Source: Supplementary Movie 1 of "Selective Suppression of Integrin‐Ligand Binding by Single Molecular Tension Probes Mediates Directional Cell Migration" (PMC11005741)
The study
The authors plate mouse embryonic fibroblasts (MEFs) on fibronectin surfaces carrying molecular tension probes. Each probe presents an RGDfK peptide that binds integrin αvβ3 and breaks at a set force: 12 or 56 pN (double-stranded DNA rupture) or 198 pN (biotin-neutravidin rupture). They test how this force limit affects cell behaviour.

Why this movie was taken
It belongs to a set in which cell-substrate contact is confined to printed fibronectin islands of 1, 3 or 5 µm diameter; this one uses 1 µm. The surface between islands is passivated to repel cells. The left panel is a drawing of the island pattern; the next three show live MEFs on 12, 56 and 198 pN probe surfaces, left to right. Cells appear in greyscale, with no stated cell marker; red dots are the fibronectin islands (printed with rhodamine-fibronectin). Images every 10 min for about 6 h; the printed clock runs from 0 to 350 min. Scale bar 50 µm.

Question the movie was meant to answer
How does the area and shape of cells on 1 µm islands change over time after plating, and does it differ between the three probe strengths?

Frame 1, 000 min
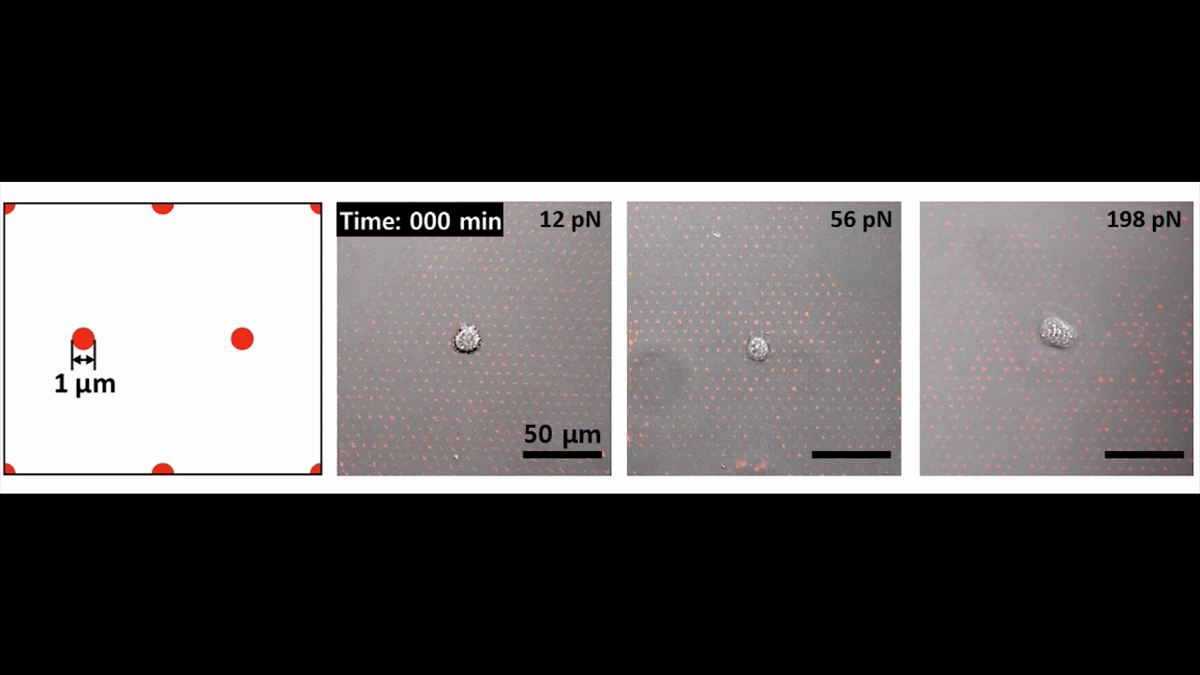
Fibroblasts attach by binding matrix through integrins. Talin and vinculin couple bound integrins to actin, so myosin contraction and retrograde flow pull on each bond while Arp2/3-driven polymerisation pushes the edge outward. Known work shows that load helps adhesions mature, provided the ligand holds; human fibroblasts on unpatterned RGD tethers stay spherical when the tether breaks at 33 pN or less and spread at 43 pN or more (PMC9719539). Here the RGDfK ligand for αvβ3 breaks above 12, 56 or 198 pN, which caps the force one integrin can transmit through the probe. Fibronectin not carrying a probe, or secreted by the cells, could still offer other bonds. The 1 µm islands add a second limit: each holds only a small integrin cluster, and they lie about 7 µm apart centre to centre, so the edge must cross roughly 6 µm of passivated surface. The movie asks whether weak tethers prevent that bridging.

The cells do not start level. The 198 pN cell has already spread: a thin, smooth lamella about 40 µm across surrounds its compact, thick body and covers many islands. The 56 pN cell is nearly spherical, about 14 µm wide, and the 12 pN cell is round, about 18 µm, with a knobbly outline that suggests blebs or short ruffles; in both, cortical tension still dominates over adhesion. With one cell per surface and perhaps different landing times, this head start cannot yet be assigned to probe strength.

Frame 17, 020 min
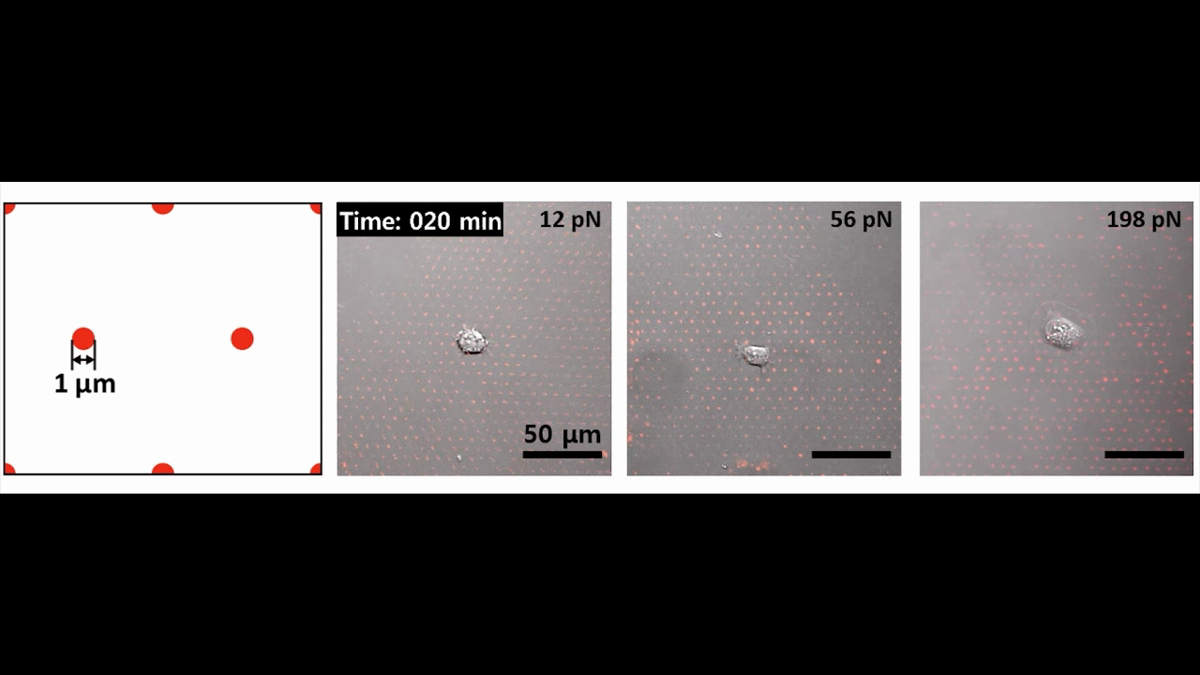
The two rounded cells are moving from passive sitting to active probing, while the 198 pN cell holds the spread it already had. The 12 pN cell loses its round outline, with small points on its flanks by 10 min and a broader, angular body with short spikes by 20 min. The 56 pN cell changes later but more sharply, staying nearly round at 10 min and then becoming angular with a thin, tapered extension on one side. Its body has also moved about 4 µm relative to the islands, so its early contacts probably still let it shift. The 198 pN cell keeps its compact body inside the thin lamella, whose outer arc stays about 40 µm across; a first short ridge appears where the sheet meets the upper-left of the body, perhaps an early actin bundle or fold.

The spikes are probably filopodia or narrow ruffles sampling for islands; where an integrin cluster holds, tension between it and the cortex would pull the outline into corners. In endothelial cells, gaps of 6 to 8 µm are often crossed this way, filopodium first and sheet afterwards (PMC7511357). Adhesions are not labelled, so this is inferred. Even the 12 pN cell can start protruding, which suggests the force limit matters more for stabilising protrusions than for starting them.

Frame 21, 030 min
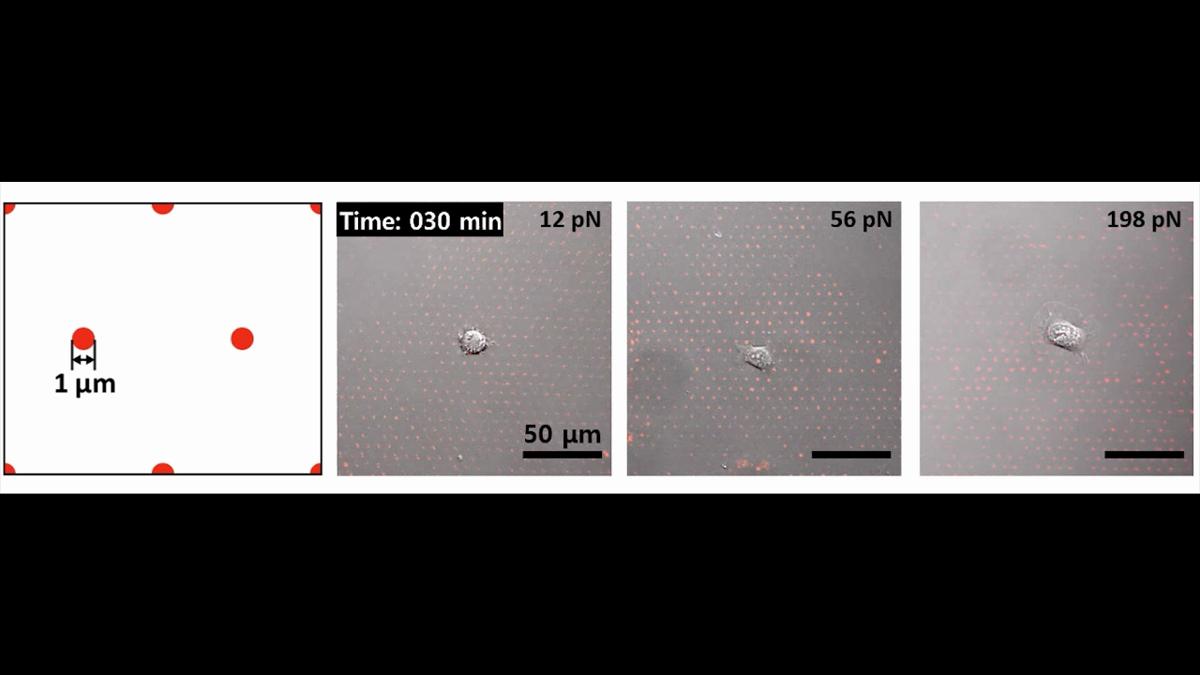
The 198 pN cell, the only one spread so far, begins to lose its sheet on one side. At 20 min its thin lamella, about 40 µm across, still formed a nearly complete ring around the thick body. By 30 min the lamella keeps a smooth arc on the upper-left side, now with ridges running from the body toward the edge, while on the right and lower-right it gives way to finger-like strands, and the body looks longer and straighter-sided. Its spread area is slightly smaller, not larger. Actin polymerisation probably still supports the smooth edge, whereas the strands look like retraction fibres left where membrane withdrew between anchored points, though new filopodia are possible.

The 12 pN cell becomes rounder with a fringe of short spikes, and the 56 pN cell reshapes with only a small gain in area. Their protrusions are turning over rather than consolidating, consistent with tethers too weak to hold them, but later landing could explain this too.

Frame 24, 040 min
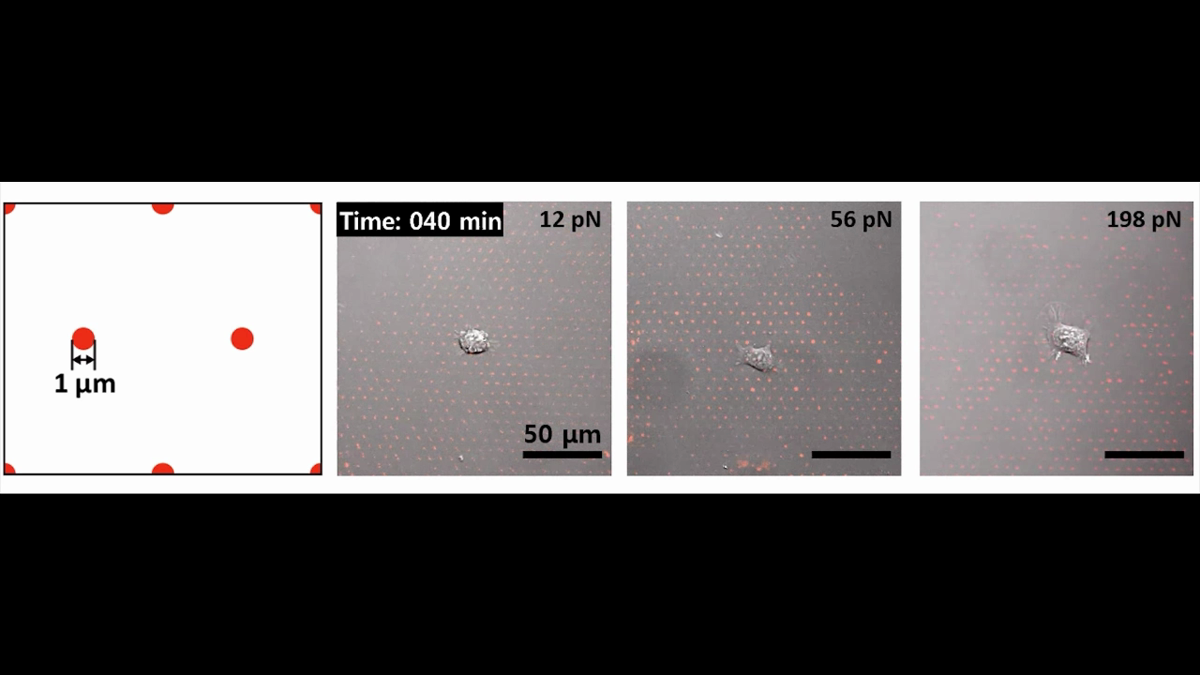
The 198 pN cell is exchanging its broad lamella for a few anchored points, so contraction is now outpacing edge protrusion around most of its margin. The smooth arc at 30 min breaks up early in the interval and only a smaller, ridged lobe remains on one side by 40 min, leaving about a fifth less spread area. Strands emerge where the sheet had been: one near the upper edge is short-lived, while a forked one below persists and the strand at the neighbouring corner thickens. This favours retraction fibres over new filopodia. The body becomes angular, with straight to inward-curving sides between corners, as expected if cortical actomyosin pulls against contacts held on separate islands. Membrane over the passivated gaps probably has nothing to hold it.

The 12 pN cell stays compact with short, changing spikes. The 56 pN cell draws out several corners, until its farthest tips lie about 30 µm apart with an inward-curving edge between the upper two, so it too now seems to pull between separate islands, with a modest gain in area. Strong tethers thus do not guarantee steady area growth; they may instead preserve discrete anchors while the sheet withdraws, though one cell per condition cannot establish this.

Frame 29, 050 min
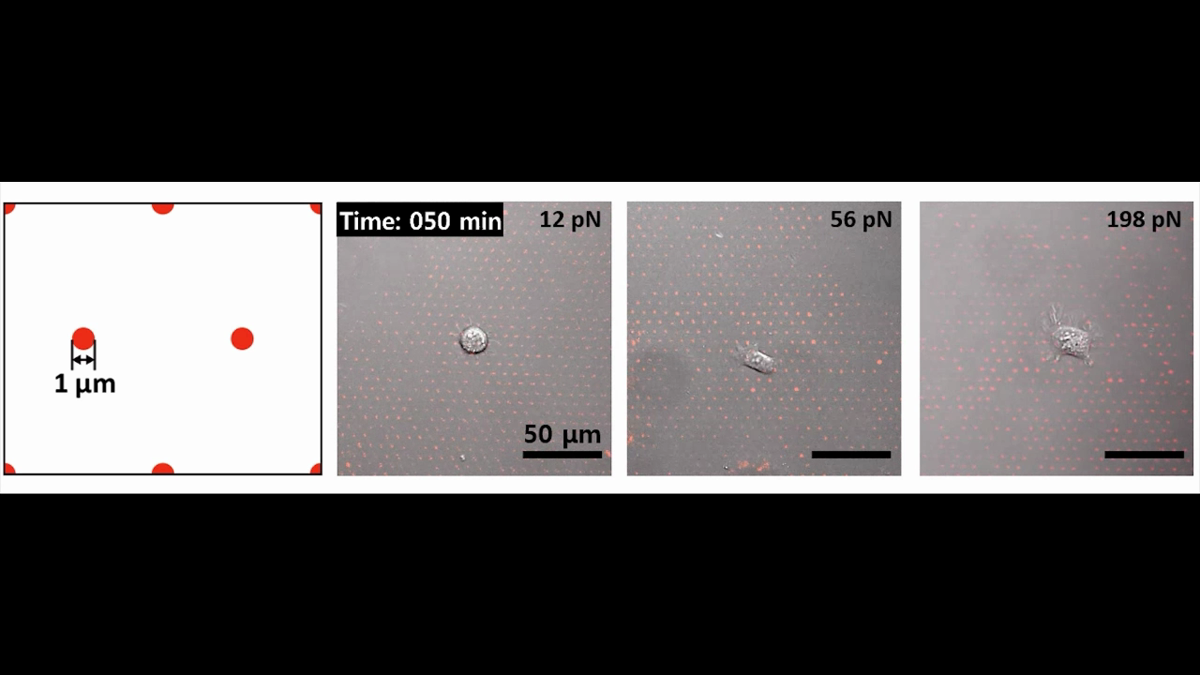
The two weaker-probe fibroblasts pull inward, while the 198 pN cell exchanges sheet for strands and ruffles. The 12 pN cell rounds into a smooth, compact disc, as expected if cortical tension wins, but it does not lose all protrusions: a few long, fine filopodia-like threads still radiate from its flanks. It keeps probing without anchors strong enough to deform its body.

The 56 pN cell gives up the corner on its upper flank and becomes a short rod. Its thick body lies toward one end, while a thin, ragged margin remains spread over islands at the other. Contacts on that flank probably failed or disassembled, leaving actomyosin to shorten the cell across its width while anchors at the ends resist.

The 198 pN cell loses the smooth edge of its upper-left lobe, which leaves a long forked strand and finer ones, while small ruffled fans appear on its upper-right flank. Strands replacing the former sheet strengthen the retraction-fibre reading, and the new fans show that protrusion continues elsewhere. Strong tethers may therefore hold membrane at islands without preventing withdrawal between them, although ordinary early protrusion-retraction cycling could also contribute.

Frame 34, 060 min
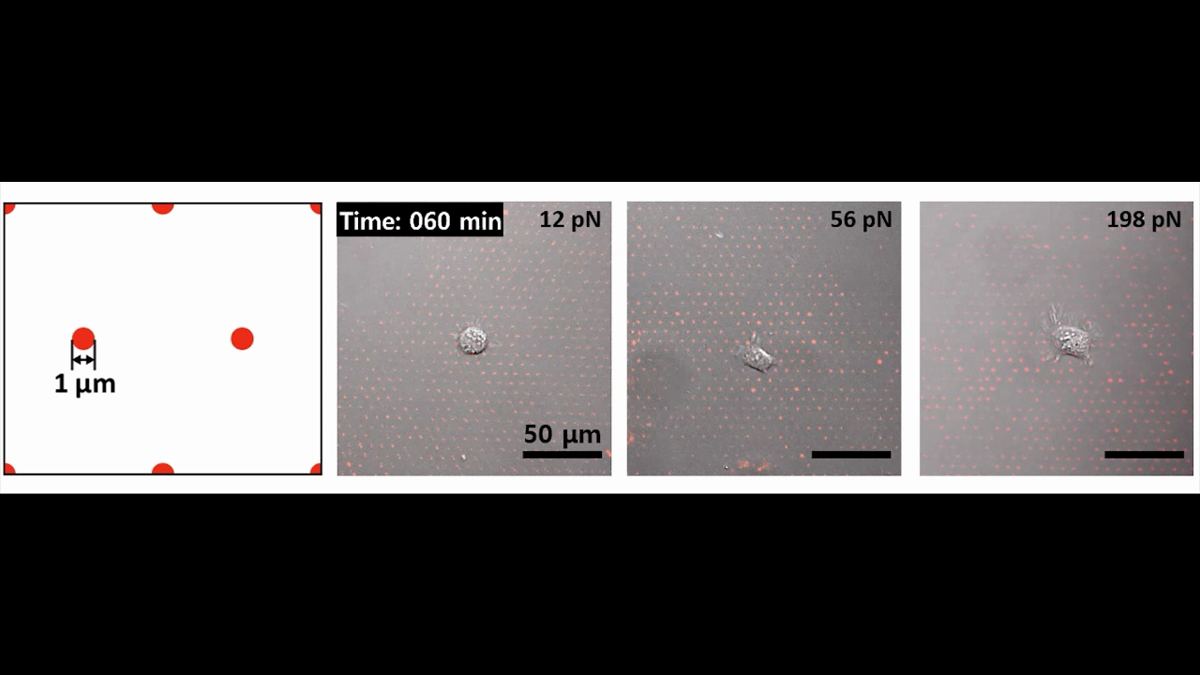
The 56 pN fibroblast has resumed protruding, so the contraction seen at 50 min was one phase of a cycle rather than a final collapse. It sends a narrow projection from its upper flank, roughly one island spacing long. Its thick end, blunt a frame ago, now has two sharp corners with an inward-curving edge between them. Actin polymerisation probably drove the projection across the passivated gap, while the corners suggest that contacts on separate islands hold against cortical tension. The ragged margin at the opposite end persists, so some anchors there last at least 10 min. Whether they hold through the probes or through fibronectin itself cannot be told here.

The 12 pN cell remains compact, with more fine spikes along its upper side and flanks: it still probes but does not spread. The 198 pN panel shows the same image as at 50 min, so nothing can be said about whether that cell's anchors held over this interval.

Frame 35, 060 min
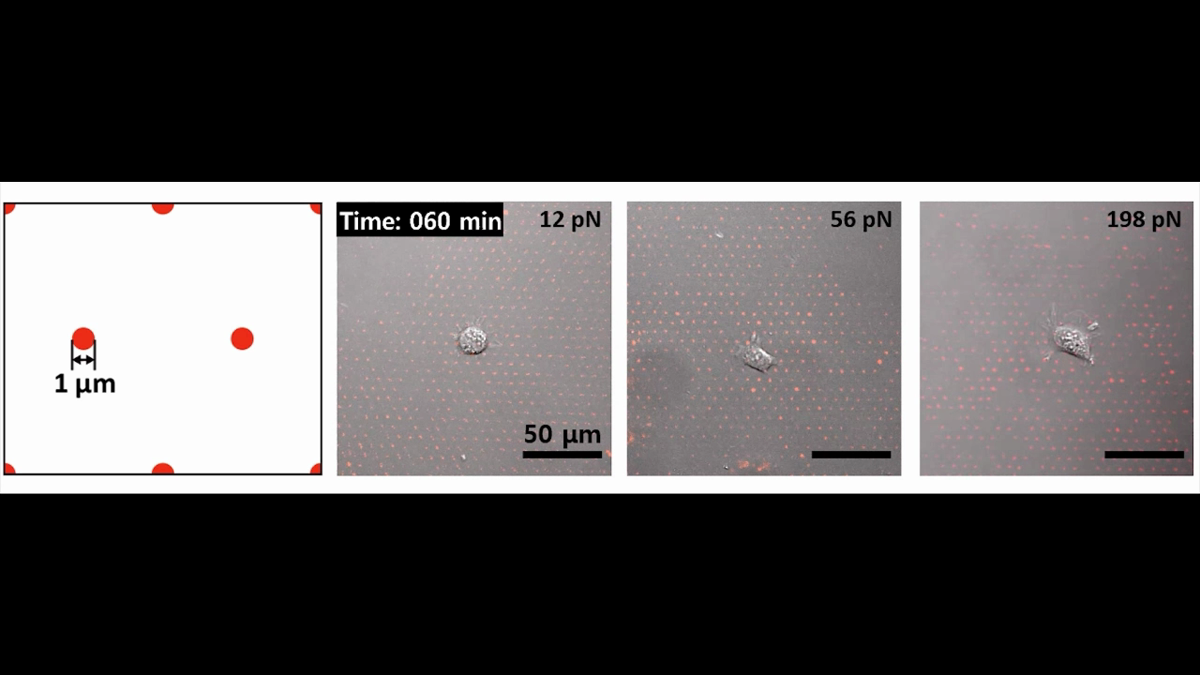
The 198 pN fibroblast is polarising around a few anchors and reaches its smallest spread so far. Its blocky body draws into a teardrop, with one corner stretched to a point at an island and a nearly straight edge along its lower flank. Actomyosin probably tightens the cortex between contacts that hold, while weaker contacts release. The ruffled fringe on the upper flank thins to a few fine strands and a faint arc, and the forked strand below narrows, yet its tip stays put. Spread area is now a little over half of that at the start. The persistent outer points favour retraction fibres left by the withdrawn sheet. A compact, thick knob appears beyond the upper flank near an island; it may be membrane gathered at an anchored tip, or a local ruffle.

The clock still reads 60 min and the 12 and 56 pN cells are unchanged, because the 198 pN panel steps a few frames ahead of the clock, by up to about one 10 min interval. Strong anchorage here accompanies a change of shape, without recovery of spread area.

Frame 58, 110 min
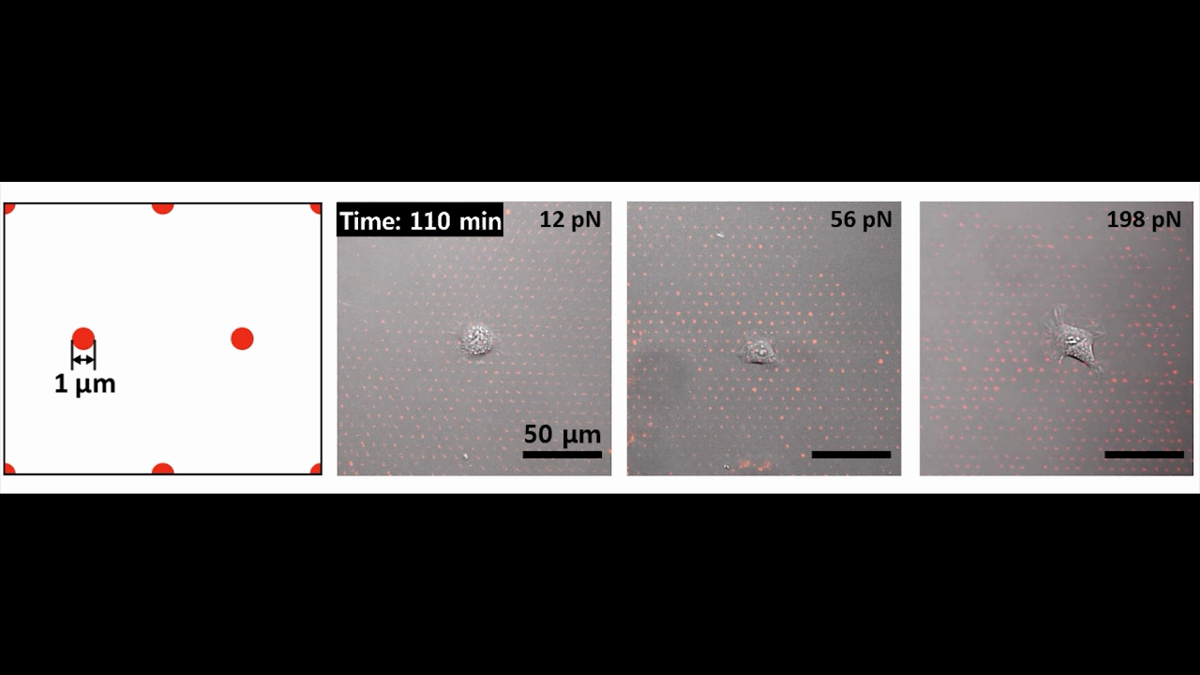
The 198 pN fibroblast is spreading again, while the other two still fail to build on their protrusions. Strands on its upper-left flank lengthen and multiply into a ragged fan, mostly by 90 min. Faint, thin membrane then joins neighbouring strands on the upper-right, left and lower-left flanks, and the opposite corner lengthens by about one island spacing. Spread area grows by about half. Because membrane advances outward, it probably reflects new actin-driven protrusion guided by anchored strands and not only retraction fibres. The body's sides curve inward between corners, as expected if actomyosin pulls against well-held islands. The knob beyond the upper flank is lost by 80 min, so it was a transient structure rather than a lasting anchor.

The 56 pN cell loses its upper projection over the first 10 to 20 min, becomes a compact wedge, then changes its corners without lasting gain; crossing a gap did not secure the new contact. The 12 pN cell keeps a shifting halo of fine filopodia-like spikes. By 110 min its body looks slightly broader and softer-edged, possibly early flattening, though a focus change could contribute.

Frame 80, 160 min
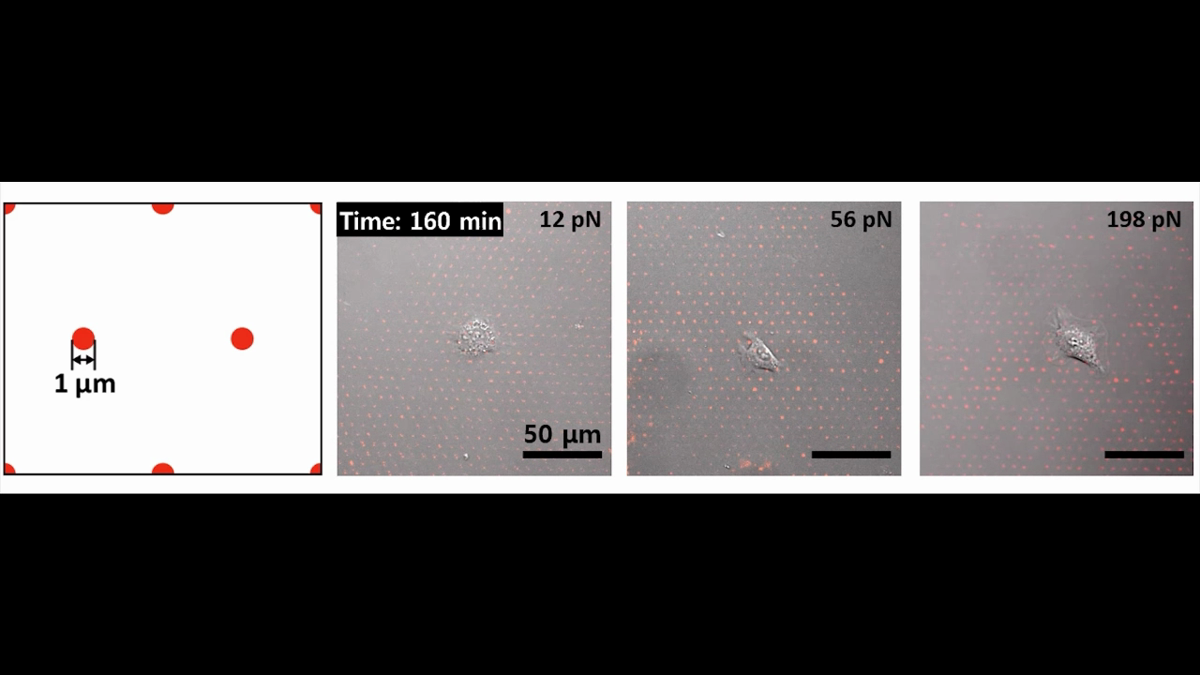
The 56 pN fibroblast now holds a tensioned edge for much longer than before, so a 56 pN limit does not rule out anchoring across gaps. By 120 min it throws projections from its upper and lower-left flanks, turning the wedge into a triangle. The left edge between them soon gives way to a ragged margin, but the straight edge on the opposite side persists to 160 min. Cortical actomyosin is probably stretched there between contacts on separate islands, through the probes or other bonds to fibronectin. The cell elongates along this edge, from about 26 to 33 µm between its farthest points, and gains roughly a fifth in area.

The 12 pN cell gradually becomes broader, lower in relief and more granular, which strengthens the case for real flattening over a focus change. It stays roughly round, about 23 µm across, with no long-lived corners.

The 198 pN cell's thick body draws into a spindle, its side corners softening while its lower-right end stays tapered. Around it the thin lamella keeps closing: a continuous edge now runs down the right flank, and membrane fills in between the strands on the upper-left. Protrusion thus restores the sheet while tension shapes the body along one axis.

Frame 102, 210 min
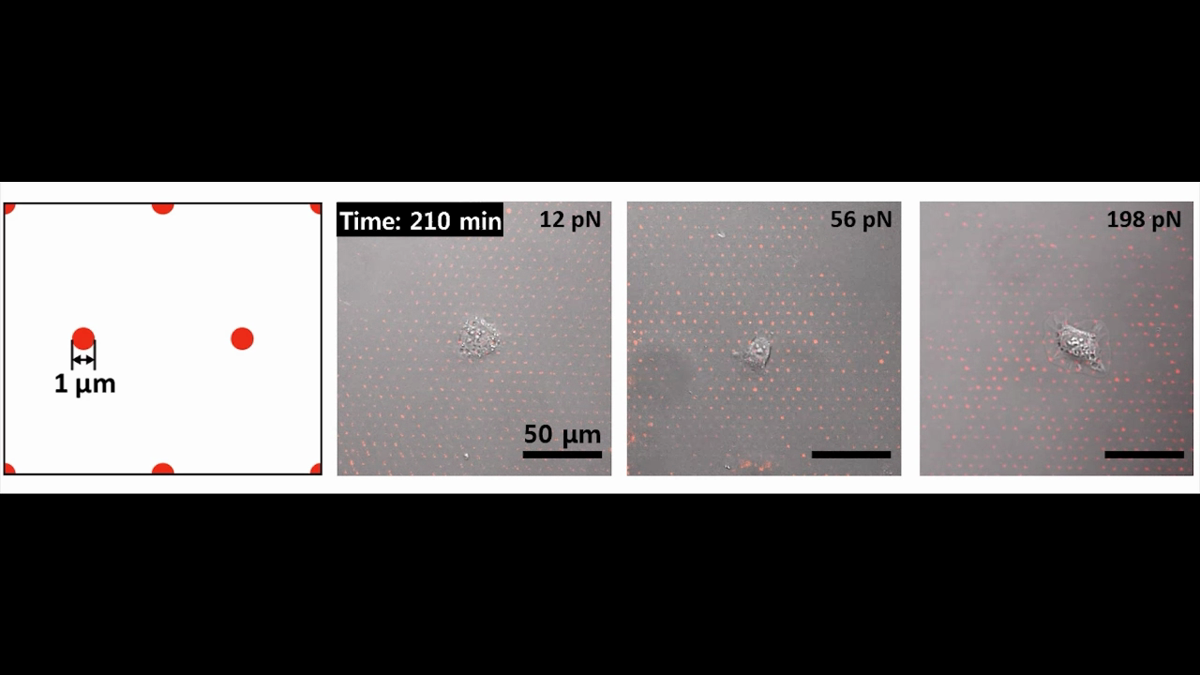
The 56 pN fibroblast loses its long-held anchorage, showing that a contact can resist tension for over an hour on these islands and still fail quickly. Its straight edge persists from about 120 to 200 min, swinging steeper by 180 min as the upper end withdraws and re-extends, so one end was renewed while the lower corner held. The cell reaches roughly 500 µm² at 180 to 200 min. Between 200 and 210 min the lower corner disappears, the edge bows outward, and the cell loses about a third of its area, shortening into a rounded body with only a small ragged tuft on the opposite flank. Cortical contraction probably pulled the cell in once the corner contact let go. Probe rupture could explain this, but so could normal adhesion disassembly.

The 198 pN fibroblast completes its thin lamella. The sheet closes across the lower flank, so a nearly continuous edge about 40 µm across surrounds a body that becomes blockier, and spread area passes its starting value. Rounded, hole-like patches appear along the body's flanks, perhaps vacuoles or places where cytoplasm thins between supports.

The 12 pN fibroblast stays granular and roughly round and broadens a little further, to about 25 µm.

